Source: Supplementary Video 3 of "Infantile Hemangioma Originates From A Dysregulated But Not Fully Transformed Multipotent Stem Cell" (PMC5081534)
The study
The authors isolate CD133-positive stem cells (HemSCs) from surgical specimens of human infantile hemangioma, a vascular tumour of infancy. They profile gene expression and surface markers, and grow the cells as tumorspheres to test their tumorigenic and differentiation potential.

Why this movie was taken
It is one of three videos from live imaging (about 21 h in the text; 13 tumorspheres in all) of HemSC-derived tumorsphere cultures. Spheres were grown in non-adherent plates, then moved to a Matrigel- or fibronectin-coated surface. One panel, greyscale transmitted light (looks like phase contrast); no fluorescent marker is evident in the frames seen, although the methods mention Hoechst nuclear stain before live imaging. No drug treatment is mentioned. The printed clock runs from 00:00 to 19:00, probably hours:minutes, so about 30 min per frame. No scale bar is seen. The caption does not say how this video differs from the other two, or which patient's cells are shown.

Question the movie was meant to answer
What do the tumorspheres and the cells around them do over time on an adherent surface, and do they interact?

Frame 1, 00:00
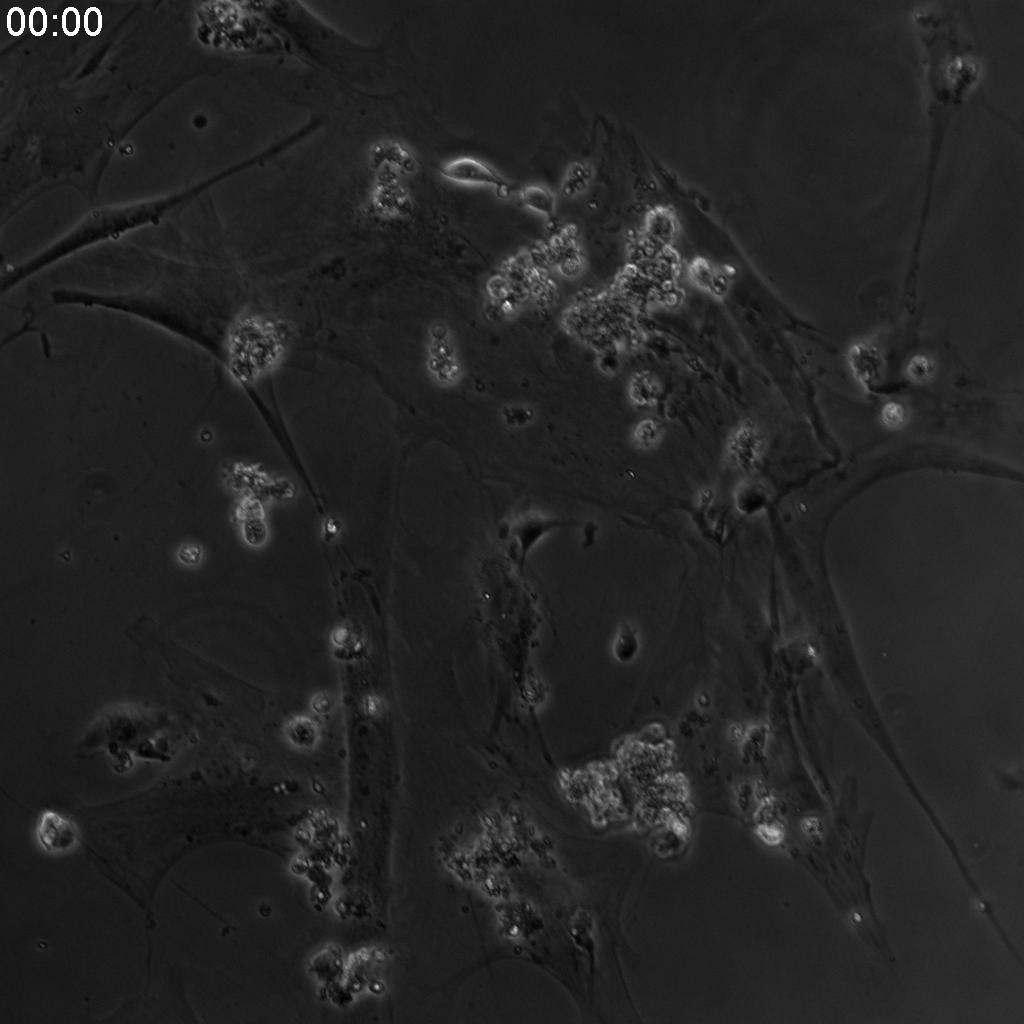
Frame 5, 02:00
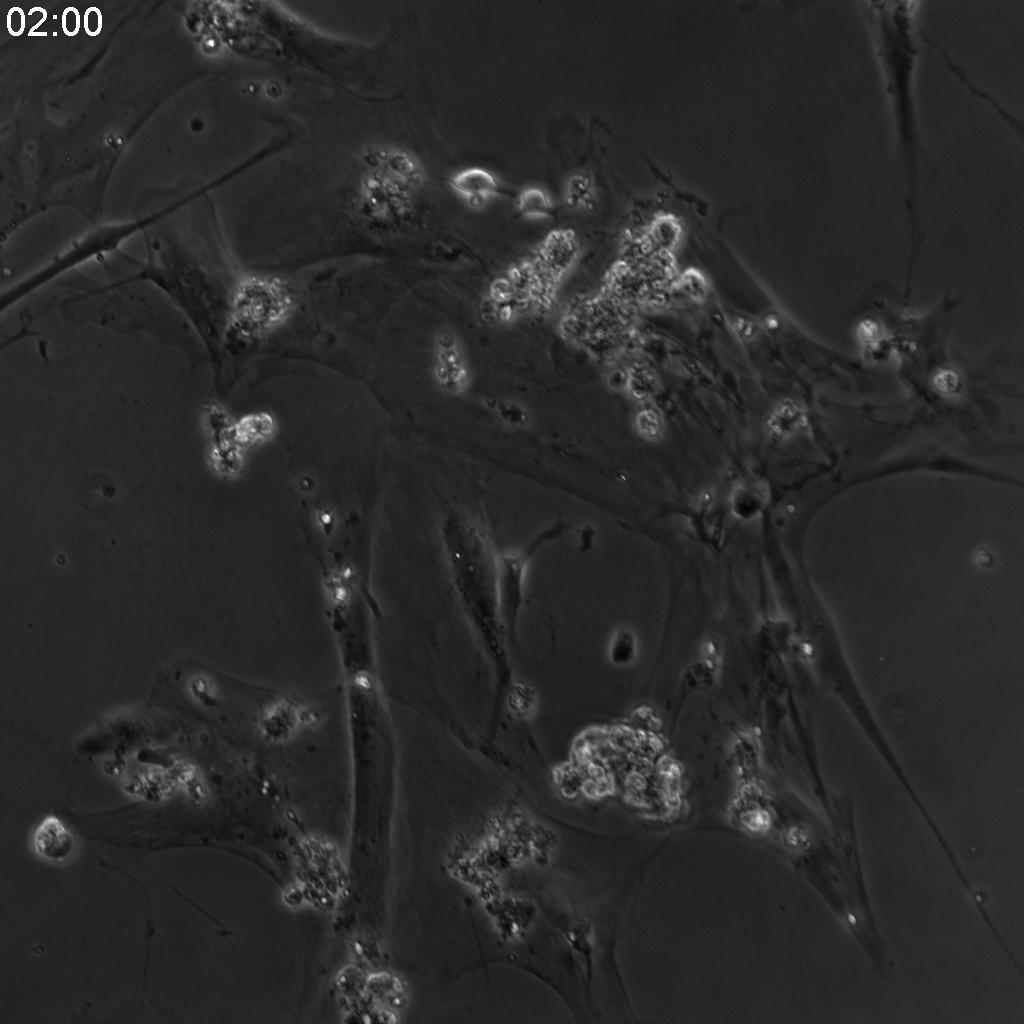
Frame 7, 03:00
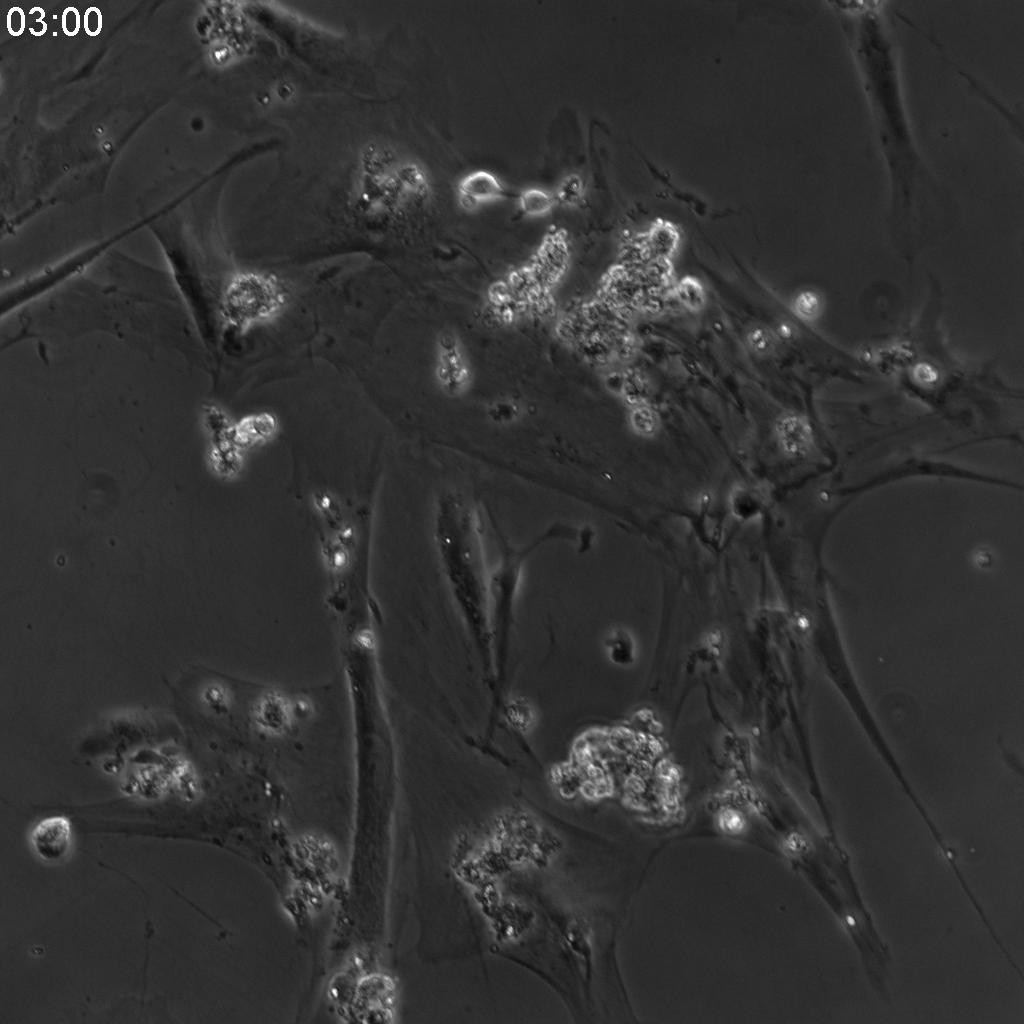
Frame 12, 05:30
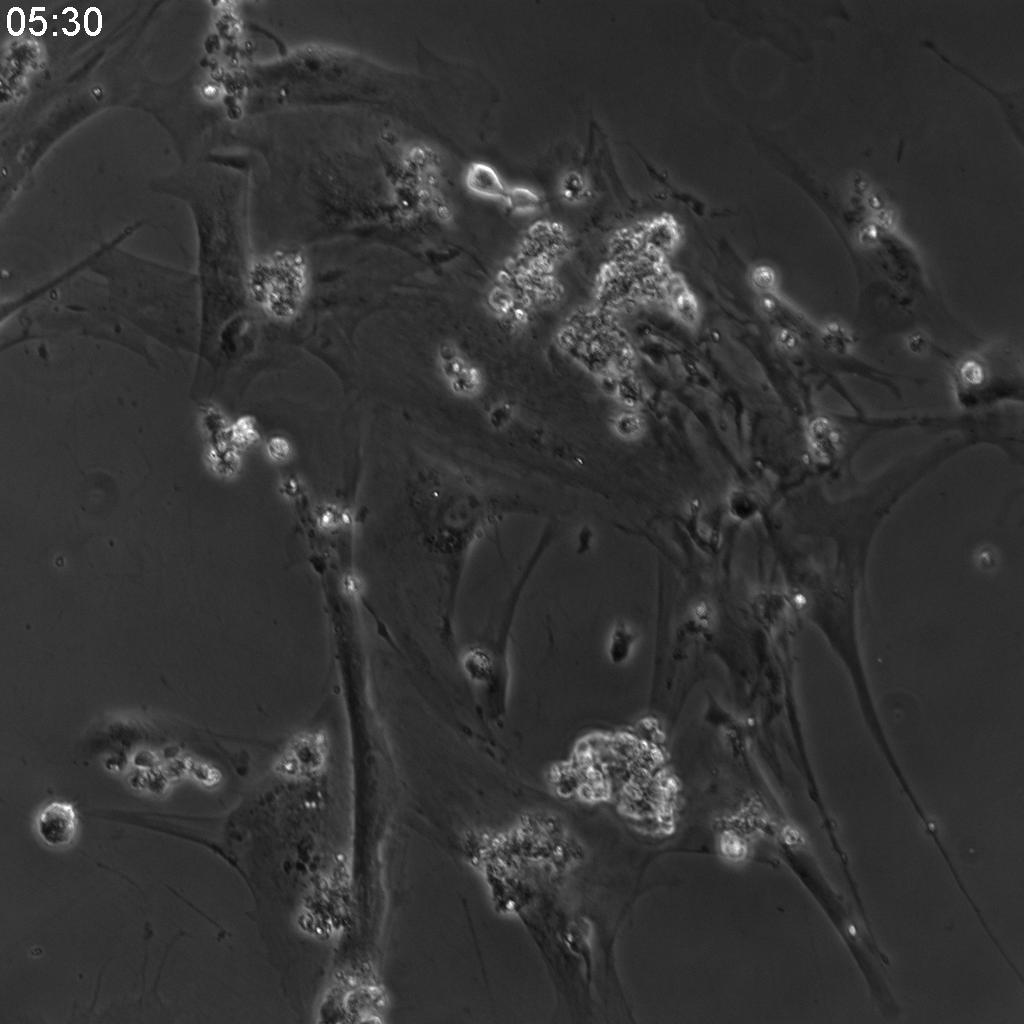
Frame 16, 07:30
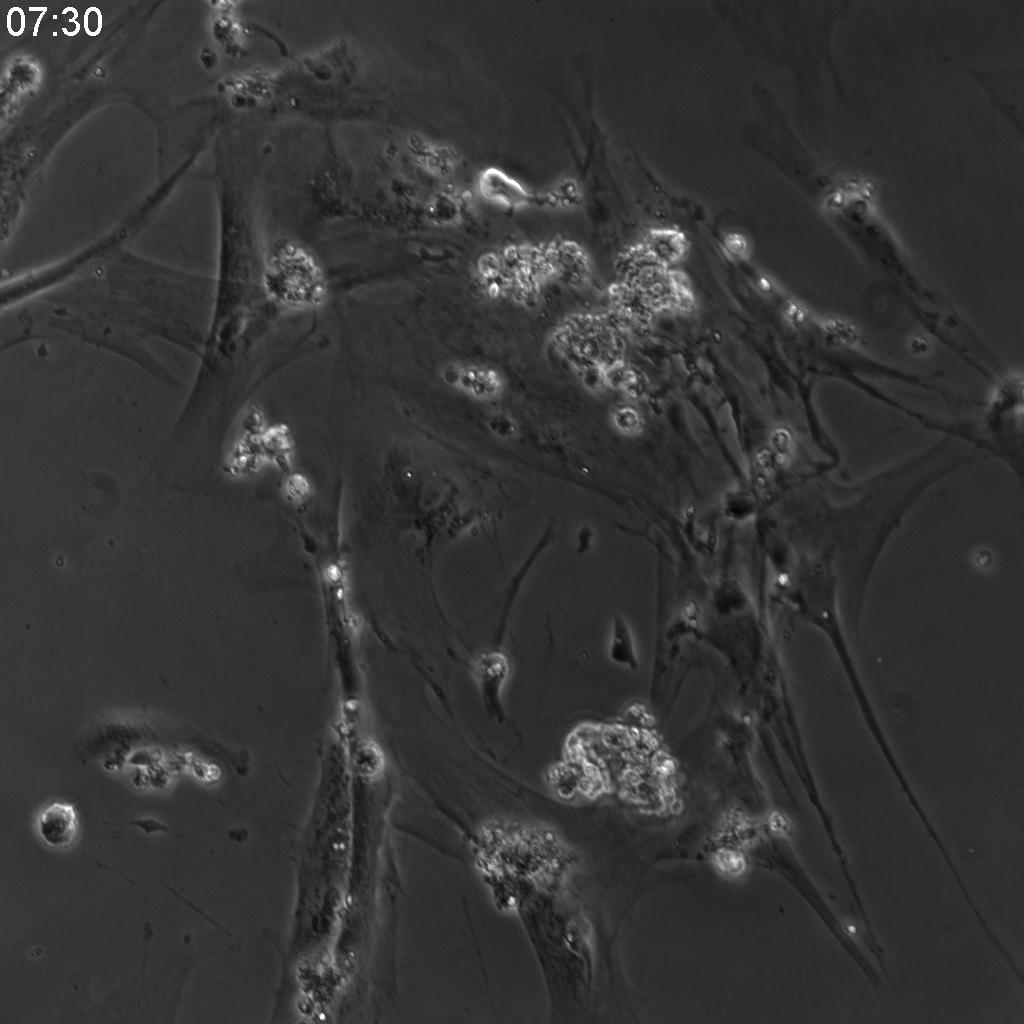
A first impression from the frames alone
Two refractile bodies joined by a bridge become one rounded cell. Seen: at 00:00 two distinct refractile bodies lie in line, joined by a fine strand. They round, the gap closes by about 05:00, they form a dumbbell and then a single rounded outline by about 08:00, which persists. Inference: besides the reading of one two-lobed cell, this sequence fits failed cytokinesis with regression of a long bridge, fusion of two cells, or one cell engulfing the other. Established: cytokinesis failure gives binucleate cells. Phase contrast shows no nuclei here, so the options stay open.

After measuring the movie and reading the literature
Two bright linked lobes draw into one cell
In one place in one culture of cells from a childhood blood-vessel tumour, two bright bodies joined by a thin strand draw together over about eight hours into one round cell; this may be one stretched cell reeling itself in or two cells becoming one, and the movie shows no nuclei to decide.

The tests that would settle this cannot be run: there is no nuclear or membrane channel and no record before the first frame. What follows rests on one event.

The event itself is real. At 00:00 two refractile lobes lie in line, joined by a thin dark strand. Their centres draw together from about 73 px at 01:00 to 39 px at 06:00, pausing late on. From about 04:30 the strand opens into a neck, and by 08:00 one smooth outline remains. It stays round to 19:00 without dividing or spreading. No frames repeat.

The final body is 1.4-1.5 times the left lobe alone, so the right lobe's contents seem to join it. It is 0.80-0.94 of the two lobes' sum, depending on which edge is traced. The measure is crude and partly disagrees with simple pooling: the sum was higher in the first frames, and the right lobe shrank before the neck opened without growth on the left. A lone rounding cell also appeared to shrink by a third.

Two cells becoming one is therefore not shown. I prefer one stretched cell with two swellings (about 45%). The right lobe's process meets the aggregate in the first three frames and is clear from the fourth; the approach follows and a strand stays behind, as when cells lose part of their adhesion and round up (PMC10165398). One spread cell in this field makes a similar ring without a partner and later spreads again. One Video 2 spindle cell pulls in a small bulge and bead. A nucleolus-like spot is weaker in the right lobe from frame 3, but not earlier.

Against this, the right lobe holds over a third of the volume, and the final body is 1.6-2.1 times the single rounded control. Regression of a late cytokinetic bridge is the main rival (about 28%). No division or midbody is seen, and fibroblasts at that stage mostly do not regress (PMC5823655). Fusion, engulfment and overlap are less likely but not excluded.

Of 15 ring-like tracks in three movies, only this one formed from two linked lobes. The source paper describes derivative formation and interaction with spheres; the passages, Figs 6 and 7 and the video caption I read do not mention this event. Detachment rounding and re-fusion of tethered sisters are both known. Interest is low unless Hoechst frames of this field survive.

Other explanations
1. Late cytokinesis regressing: tethered daughters draw into one cell, about 28%. For: two lobes on a thin bridge, neck opening, final body 1.6-2.1 times the one rounded control. Against: no mitosis filmed, no midbody seen, unequal lobes (1.4-1.9:1), processes from the start, 11 h round afterwards; in fibroblasts regression was mostly prevented at this late stage (PMC5823655). Untested: two nuclei.
2. Fusion of two unrelated cells, about 9%. For: two outlines become one, size roughly additive (0.80-0.94). Against: continuous strand at frame 1. Untested: cytoplasmic mixing.
3. One cell engulfing the other, about 8%. For: one outline at the end; right lobe shrinks before the neck opens. Against: smooth neck opening, no cup, no inner body or vacuole visible in frames 17-39, although halo light could hide one.
4. Overlap, or one body leaving, about 7%. For: final size is 6-20% below the lobe sum. Against: no body seen to leave; final body is 1.4-1.5 times the left lobe. Two closely packed cells under one halo remain possible.
5. Mitotic rounding of one cell, about 3%. Against: about 8 h to round, then 11 h without division.

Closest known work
Nearest opened (passages): PMC10165398. HeLa cells that partly lose adhesion round up and leave retraction fibres. Same: rounding with strands left behind. Differs: enzyme-triggered, 15 min, no two-lobe stage. Left as new under my reading: only a slow, two-lobed example in an HemSC culture, n = 1.
PMC5823655 (opened, passages): human fibroblasts in late cytokinesis stay joined by a bridge; regression is uncommon and traction breaks it. Same: two lobes on a thin bridge. Differs: opposite outcome, mitosis known.
PMC5432067 (opened, passages): states, citing Rengstl 2013 (PMC3870723, not in the open collection), that giant Hodgkin cells arise by incomplete cytokinesis and re-fusion of tethered sisters. Same: tethered bodies becoming one. Differs: lineage and multinuclearity known there.
PMC9712539 (opened, passages): marrow mesenchymal cells become refractile spheres, persist or revert, and can be binucleate without fusion. Same: persistent or reversible refractile rounding. Differs: induction medium, H2B-GFP.
PMC13047055 (abstract only): daughter-cell re-coalescence in cells with engineered fused chromosomes.
Two hemangioma searches showed no comparable event in titles and openings.

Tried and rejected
- Nuclear count from dark spots: not decisive. Left exceeds right from frame 3 but not in frames 1-2, and the halo edge biases the peaks.
- Volume additivity as proof of two cells: rejected. One two-lobed cell also conserves volume; final/sum is 0.80-0.94 by contour choice; early sums are higher (18-21k) and the control itself shrinks by about a third.
- Larger final size as proof of two cells: rejected. The ratio is 1.6-2.1 against one control, about 1.1 at that control's first measured stage.
- First ring search: high threshold and 11 listed frames, so weak; it missed the focal ring at frame 17. Repeated on all 39 frames at a lower threshold: it follows the focal object through all 39 frames and the control in frames 27-36. Other tracks inspected: aggregate tips, granular clusters and single rounded cells; one Video 2 ring cell joins a debris cluster but keeps its outline. None is a two-lobe merger.
- Video 1 linked trio: granular debris that stays separate. Video 2 lower refractile pair: no merger.
- A cell at upper left rounds at 17:30 and becomes debris by 18:00, so death occurs in the field; a sick focal cell is possible though its ring stays smooth.

